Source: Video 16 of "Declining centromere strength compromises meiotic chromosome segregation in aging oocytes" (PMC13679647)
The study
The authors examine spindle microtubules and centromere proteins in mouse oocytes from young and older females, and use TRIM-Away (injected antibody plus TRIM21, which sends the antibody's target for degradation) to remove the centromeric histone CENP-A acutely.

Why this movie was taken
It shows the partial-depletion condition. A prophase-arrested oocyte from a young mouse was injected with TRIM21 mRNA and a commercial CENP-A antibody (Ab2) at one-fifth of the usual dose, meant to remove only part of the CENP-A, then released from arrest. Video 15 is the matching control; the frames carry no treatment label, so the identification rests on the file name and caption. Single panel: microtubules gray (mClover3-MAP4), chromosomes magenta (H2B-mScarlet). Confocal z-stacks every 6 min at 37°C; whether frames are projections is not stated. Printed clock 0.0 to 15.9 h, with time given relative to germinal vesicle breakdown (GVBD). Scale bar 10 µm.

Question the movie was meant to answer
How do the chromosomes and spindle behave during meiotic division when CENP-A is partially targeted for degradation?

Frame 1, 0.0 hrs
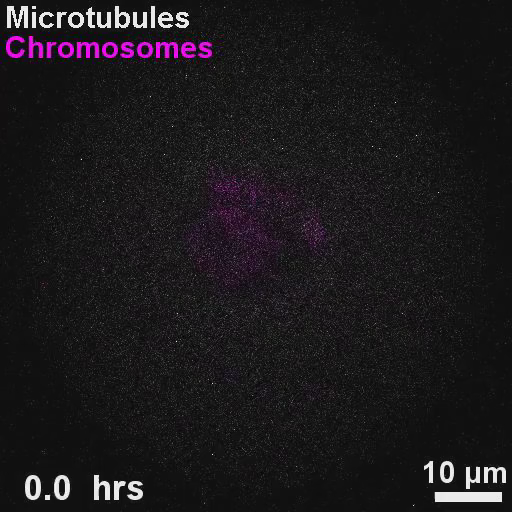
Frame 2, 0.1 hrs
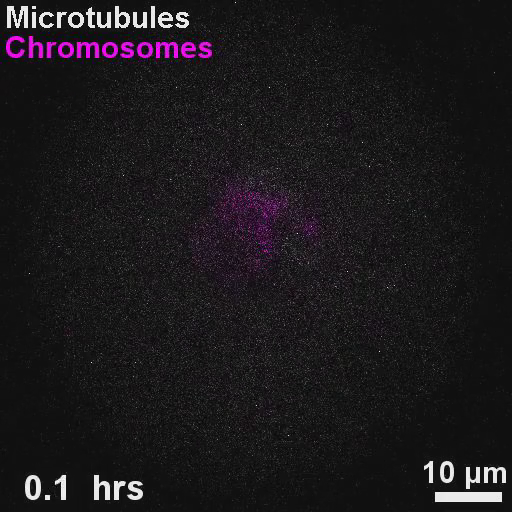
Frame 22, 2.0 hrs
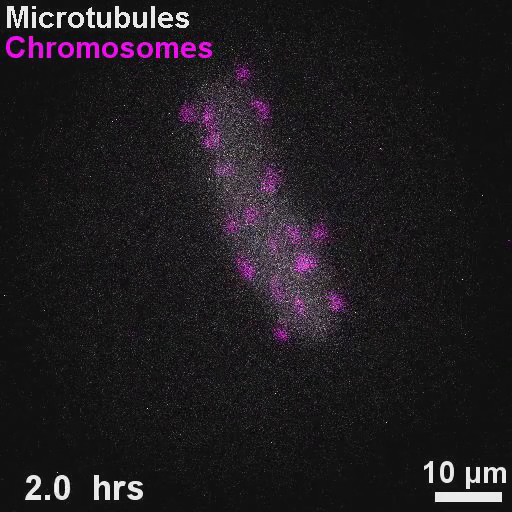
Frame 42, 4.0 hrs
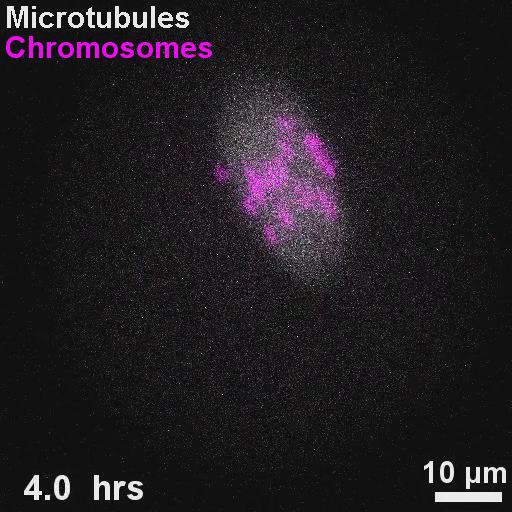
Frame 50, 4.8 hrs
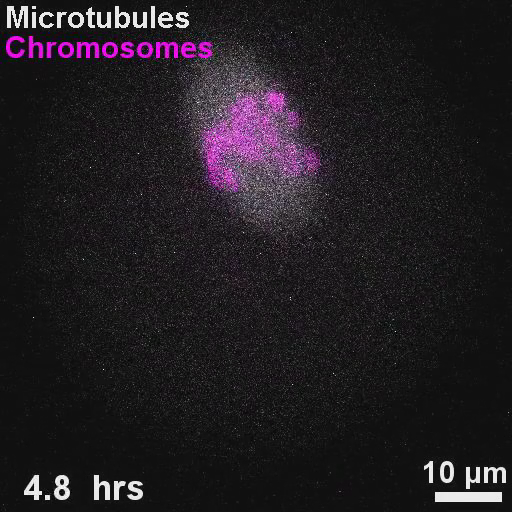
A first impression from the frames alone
Spindle over-extends to about 45-48 µm with dispersed chromosomes, then shortens by about a third without outside intervention. Seen: the MAP4 array stretches to roughly 45-48 µm by 2.5-3.0 h with H2B bodies along its whole length. It then shortens to 31-33 µm by 4.0 h, without passing through anaphase or collapsing. Earlier notes put the study's two controls at 28-31 µm and a full-dose oocyte at about 50 µm. Known from other work: loss of stable kinetochore attachment can give overly long oocyte spindles. Inference: partial centromere weakening may delay, rather than abolish, the kinetochore-bivalent load that opposes antiparallel sliding, so length overshoots and then recovers. The full-dose cell reportedly also shortens with scattered chromosomes, so a clock-driven change in microtubule sliding or turnover is an equally live explanation.

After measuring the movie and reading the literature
Egg spindle overstretches, then shortens back to normal
In one mouse egg cell meant to lose about half of a key centromere protein, the chromosome-separating spindle stretched to about one and a half times its later length and shortened again before division; one of two other depleted cells did the same, and none of three control cells stretched that far.

In meiosis I the mouse oocyte turns a ball of microtubules into a bipolar spindle by sliding antiparallel microtubules apart; stable kinetochore attachments are thought to limit that extension. Does a partly CENP-A-depleted oocyte overextend its spindle and then recover?

What cannot be tested here comes first: one cell per condition, no 3D length, no attachment or motor readout. Cause and mechanism are inference.

What is seen: in Video 16 the MAP4 array grows from 28 µm at 1.3 h to 44-45 µm at 2.2-3.0 h, with chromosomes along its whole length, then shortens to 29-30 µm by about 4 h and 25-26 µm before anaphase. Peak/late ratio is 1.52-1.57 at every threshold. Tilt cannot explain the net change: projection only hides length, and the later spindle turns about 145 degrees in the image plane while staying 26-31 µm.

Overshoot appears in 2 of 3 depletion cells (Videos 16 and 4, not 6) and 0 of 3 controls. That split is too small to be statistical evidence. Controls shorten too, Video 15 from 30.7 to about 22 µm, so the event may be an exaggerated normal step.

The reader's explanation, delayed kinetochore-bivalent load, is partly supported. Overshoot fits NDC80-9D oocytes and Mis12-null oocytes, and in Video 16 chromosomes begin to gather slightly before the spindle shortens. Two cells speak against it. Video 6 has scattered chromosomes without overshoot. Video 4 falls from 43 to 26.5 µm, rebounds to 32, and is 25-26 µm at frames 52-64 with chromosomes still spread about twice as widely as in controls. The speed and rebound in Video 4 could include tilt, since spread and length shrink in proportion; its widening and lost waist argue for a real change of shape. A fixed clock fits poorly: half-decline comes 1.7 h after microtubule onset in Video 4 and at least 3 h in Video 16.

I infer that shortening can occur without alignment, from one cell; unaligned kinetochores could still bear load.

The source paper's text and legends report scatter, misalignment, lagging and timing, with no match for 'spindle length' or 'elongat'. Its figures, including Fig. S5 d, were unavailable. The nearest paper opened is the Mis12 study, which gives long metaphase spindles but no reversal in the passages read. Courtois 2021 could not be opened and may already contain the time course. The overshoot is a new case of a known kind; the reversal is what may be new. The authors' existing z-stacks could show how often it happens.

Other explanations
1. Congression-driven recovery (reader's inference): for - gathering slightly precedes shortening in V16; against - V4 is short by frames 52-64 with scattered chromosomes. Unaligned kinetochores may still bear load. About 25%.
2. Clock from GVBD: for - half-decline at least 3.0 h after microtubule onset in V16 and 3.0 h in control V15; against - 1.7 h in V4. In V16, V3, V5 and V6 onset falls at or before the first measured frame (8), so their intervals are minimum values. About 15%.
3. Mechanical failure of a thin, waisted array: for - V4 shortens at up to 35 µm/h as its waist disappears; against - V16 has no such waist and shortens more slowly at near-constant width. Overlaps the best explanation; about 20%.
4. Exaggerated normal programme: for - all three controls lengthen and then shorten, V15 by 28%. Likely part of the answer.
5. Tilt: under 7% for V16's net change; for the speed and rebound in V4 it remains open.
6. Cell-to-cell variation: not excluded with one cell per condition; the 2/3 against 0/3 split is not statistically distinguishable. MAP4 contrast is similar in V16 and V15, so overexpression is a poor explanation. End-on viewing may hide length in V6, which is round and wide.

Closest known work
Nearest paper opened: PMC13336412 (Mis12 deletion, 2026; passages). Same: much longer metaphase I spindle, scattered chromosomes, accelerated division. Differs: length is reported at metaphase I; no return to normal in the passages read.
PMC12214816 (MPS1, 2025; passages). Same: NDC80-9D oocytes form an excessively elongated bipolar spindle, and stable attachments are said to prevent this. Differs: perturbation; no return described in the passages read.
PMC7253481 (Prc1/Ndc80, 2020; passages). Kinetochores are needed for MI bipolarization; its Methods allow for bipolar spindles that collapse. Differs: collapse is not return to a stable bipolar length.
PMC12457643 (Kif11, 2025; only the abstract opening from searches and the title page): KIF11 sliding drives elongation.
Not readable: Courtois 2021, EMBO Rep 22:e51400, known here only by title and citations. It is the paper most likely to contain the overshoot and possibly its time course.
Left as new: the reversal, and that it can occur without alignment (1 cell).

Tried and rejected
Rejected for V16: tilt as the cause of the net change, threshold choice, repeated frames and loss of MAP4 signal. Came out against the reading: dose dependence (V16 and V4 peak alike, V6 has no overshoot), a common clock, congression as a requirement (V4), and controls that do not shorten (V15 falls 28%). V6's peak/late ratio is uninformative because its late window lies next to both its length plateau and anaphase. Not run: rotation test on V4.

